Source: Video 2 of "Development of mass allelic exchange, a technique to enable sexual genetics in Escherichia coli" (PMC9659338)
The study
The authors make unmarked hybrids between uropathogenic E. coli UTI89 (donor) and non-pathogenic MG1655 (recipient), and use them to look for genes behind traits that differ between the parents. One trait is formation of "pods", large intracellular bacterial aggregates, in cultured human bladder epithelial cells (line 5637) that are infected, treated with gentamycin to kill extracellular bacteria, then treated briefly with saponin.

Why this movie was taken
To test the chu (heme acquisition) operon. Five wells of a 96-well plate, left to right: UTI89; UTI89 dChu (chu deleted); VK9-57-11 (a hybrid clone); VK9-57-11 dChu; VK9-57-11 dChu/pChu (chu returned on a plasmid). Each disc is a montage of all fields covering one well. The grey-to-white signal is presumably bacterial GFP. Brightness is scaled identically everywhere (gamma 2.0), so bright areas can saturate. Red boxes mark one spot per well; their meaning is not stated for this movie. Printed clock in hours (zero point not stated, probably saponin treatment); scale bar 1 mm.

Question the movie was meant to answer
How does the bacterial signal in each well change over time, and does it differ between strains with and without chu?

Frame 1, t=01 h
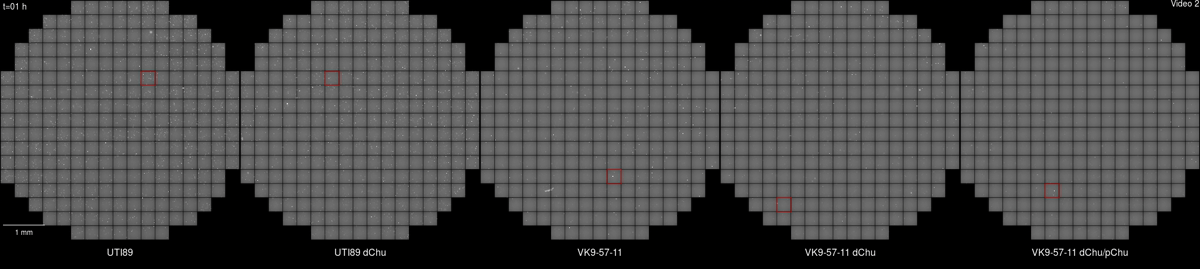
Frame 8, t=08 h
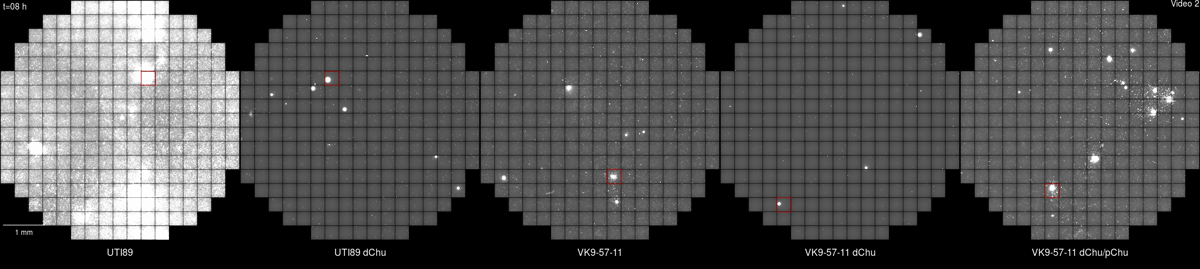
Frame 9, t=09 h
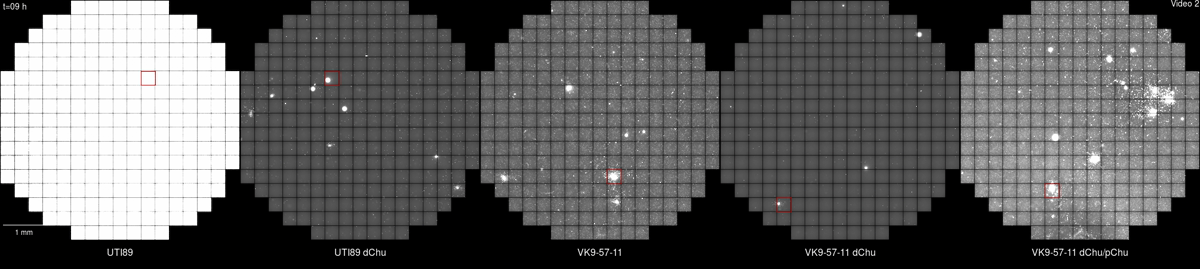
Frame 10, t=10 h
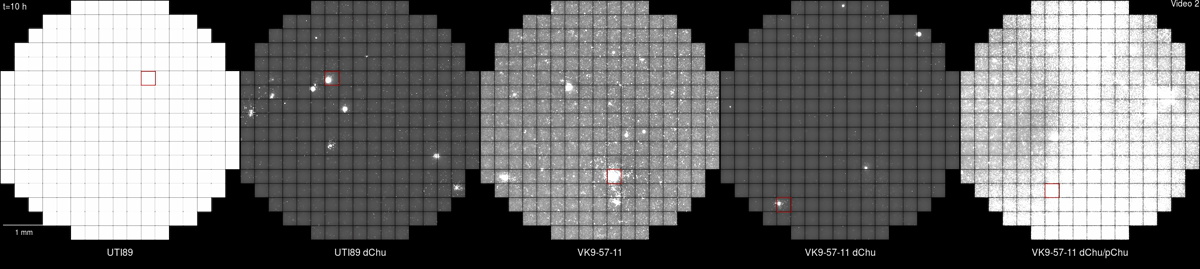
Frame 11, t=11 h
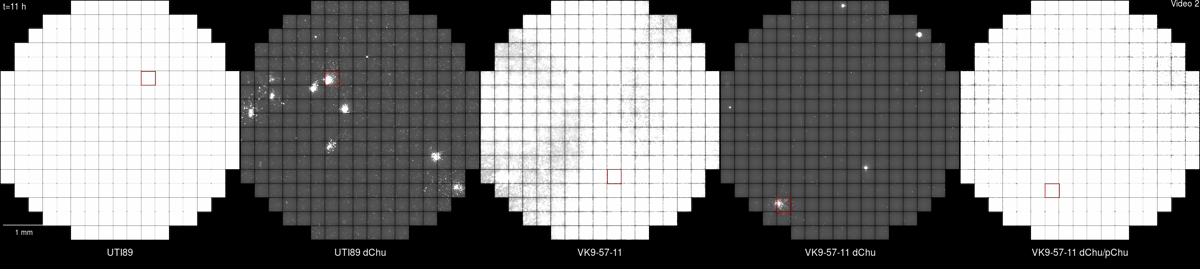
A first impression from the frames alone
Widely separated pods of different sizes turn ragged within about 1-2 h, and small edge foci do so before the largest one. Seen: at 8-9 h most foci are compact. By 10 h small foci near the well edges and one near the centre are ragged, while the bright boxed focus is still mostly compact. By 11 h nearly all are ragged with satellite specks. Inference: if dispersal only required a pod to reach a critical size, the largest should go first. Near-synchronous release regardless of size suggests a clock or shared trigger, such as host cell death or detachment, fading gentamycin protection outside cells, a change in the medium, or a bacterial switch to motility. Greater edge effects (evaporation, thinner monolayer) could explain the order.

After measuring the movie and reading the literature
Pods break up; their order is unresolved
Eight clumps of bacteria in one well of bladder cells break up within about two to three hours, but whether small or edge clumps really go first cannot be decided, because early scatter around a large bright clump is easily missed in this movie.

The test that the claim most needs came out against it. The first reader saw small edge pods break up before the largest in the UTI89 dChu well. With one rule applied to all foci, the relation of break-up time to size ranged from -0.29 to 0.69 across nine shape settings, and to edge distance from -0.04 to 0.55. When the early scatter of a small focus was pasted onto the big boxed pod, the measure missed it at 9 and 10 h. Large bright pods can hide early release, so the order is undecided in either direction. Fig. S6E supports this: specks lie by the boxed pod at 10 h, when the montage still looks mostly compact.

The break-up itself is seen. Eight of 11 followed foci turn from compact to ragged between 9 and 11 h by eye, above random positions at 11 h. Three faint foci never do. It repeats in the UTI89 well of Movie S1, where 10 of 13 foci break up by eye at 4-5 h.

Is there a shared clock? Those two wells are loosely synchronous, which speaks for one. In VK9-57-11 dChu, however, one of four foci is ragged by 10-11 h under all nine settings, whereas one is never ragged and two are not under seven of nine. The middle one does gain ring signal from 9 h, so the contrast rests on shape. In the complemented well four of seven break up by 8 h and three are not by 9 h at one setting, but this split changes with setting. A single clock across wells is excluded by different hours; a looser, strain-specific one is not.

Critical size is not general in the wells counted: in VK dChu a larger focus outlasts a smaller one, while in the complemented well larger ones go earlier.

The favoured reading, at about 60%, is that pods open or leak individually around a stage set by the strain, and freed bacteria multiply outside. Two of eight foci are nearly flat, then about double each hour. Rupture, host death and motility are untested. Later break-up in the two chu-deleted wells agrees with the authors' delayed pod formation, with one well per strain.

Release from such communities is known. The nearest paper opened, a bladder-chip study with the same cell line, reports asynchronous growth and mixed fates, including shedding and none. Only break-up times in this assay remain as new, from few foci at hourly steps. Dense time-lapse, unsaturated images, a host-membrane dye and replicate wells would settle the order.

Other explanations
Shared clock or trigger inside a well, possibly strain-specific (about 15%). For: 8 of 8 ragged foci here within 9-11 h, 10 of 13 in Movie S1 UTI89 at 4-5 h. A common start at saponin would also give this. Against: 1 of 4 VK dChu foci ragged while 2-3 are not, 2 h later; different wells at different hours. Fading gentamycin is unlikely since the legend says it was removed before saponin, but the drug content of the imaging medium is not stated.
Two kinds of focus, loosely packed groups and true pods (about 10%). For: the authors separate them by solidity and compactness; foci J, K, L never spread. Against: most early foci begin round. Untested without a host-cell stain.
Critical size alone (about 5%). For: pChu, larger earlier (rho -0.80, n=7, p=0.03, censored); Movie S1 4 h area rho -0.74/-0.77 but partly circular, 3 h area -0.38 (p=0.2, n=13). Against: VK9-57-11 rho 0.63 (n=4, p=0.37); in VK dChu an 18 px focus at 9 h outlasts the 11 px boxed one. UTI89 dChu undecided.
Edge position (about 5%). For: eye calls here and in Movie S1 (0.61, p=0.03). Against: uniform settings -0.04 to 0.55; Movie S1 ring measure p=0.16; central F early; two VK dChu edge foci late.
Display artefact: under 3% for break-up itself; a likely contributor to the apparent size order (recovery test).

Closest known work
Nearest: PMC8354636 (opened, passages). Bladder-chip with the same 5637 line: growth asynchronous; communities only shed (28), exfoliated without shedding (27), did both (31) or neither (14); some shrink as they shed. Same: neighbouring communities differ in whether and when they release bacteria. Differs: flow, antibiotic cycles, no saponin or chu comparison. What is left as new: only hourly break-up times in this assay.
PMC9714745 (opened, passages): review; growth overwhelms the cell, which ruptures; dispersal follows; the cues are not fully known.
PMC11495030 (opened, passages): advanced communities, host cell rupture, release.
PMC12407437 (opened by keyword, no match): no use here.
PMC9659338 (source): Fig. S6E as above.

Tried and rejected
Size order and edge order: both vary with settings, not kept. My earlier statement that break-up follows neither size nor a clock was too wide: the recovery test shows early scatter on the largest pod can be missed, so size independence is not shown either. Local-background speck test: fails on visible cases, negatives discarded. Ring test in the VK9-57-11 and pChu wells fails because background rises. Hourly doubling claimed only for E and F; the other six foci rise more gradually, with saturated pixels in larger ones. Shrink-then-spread as evidence of rupture: VK 'below' fits, VK dChu top does not. Scale-bar text dropped from Movie S1 foci. Not possible with these files: finer time steps, host death dye, non-motile strain, replicate wells, volume.

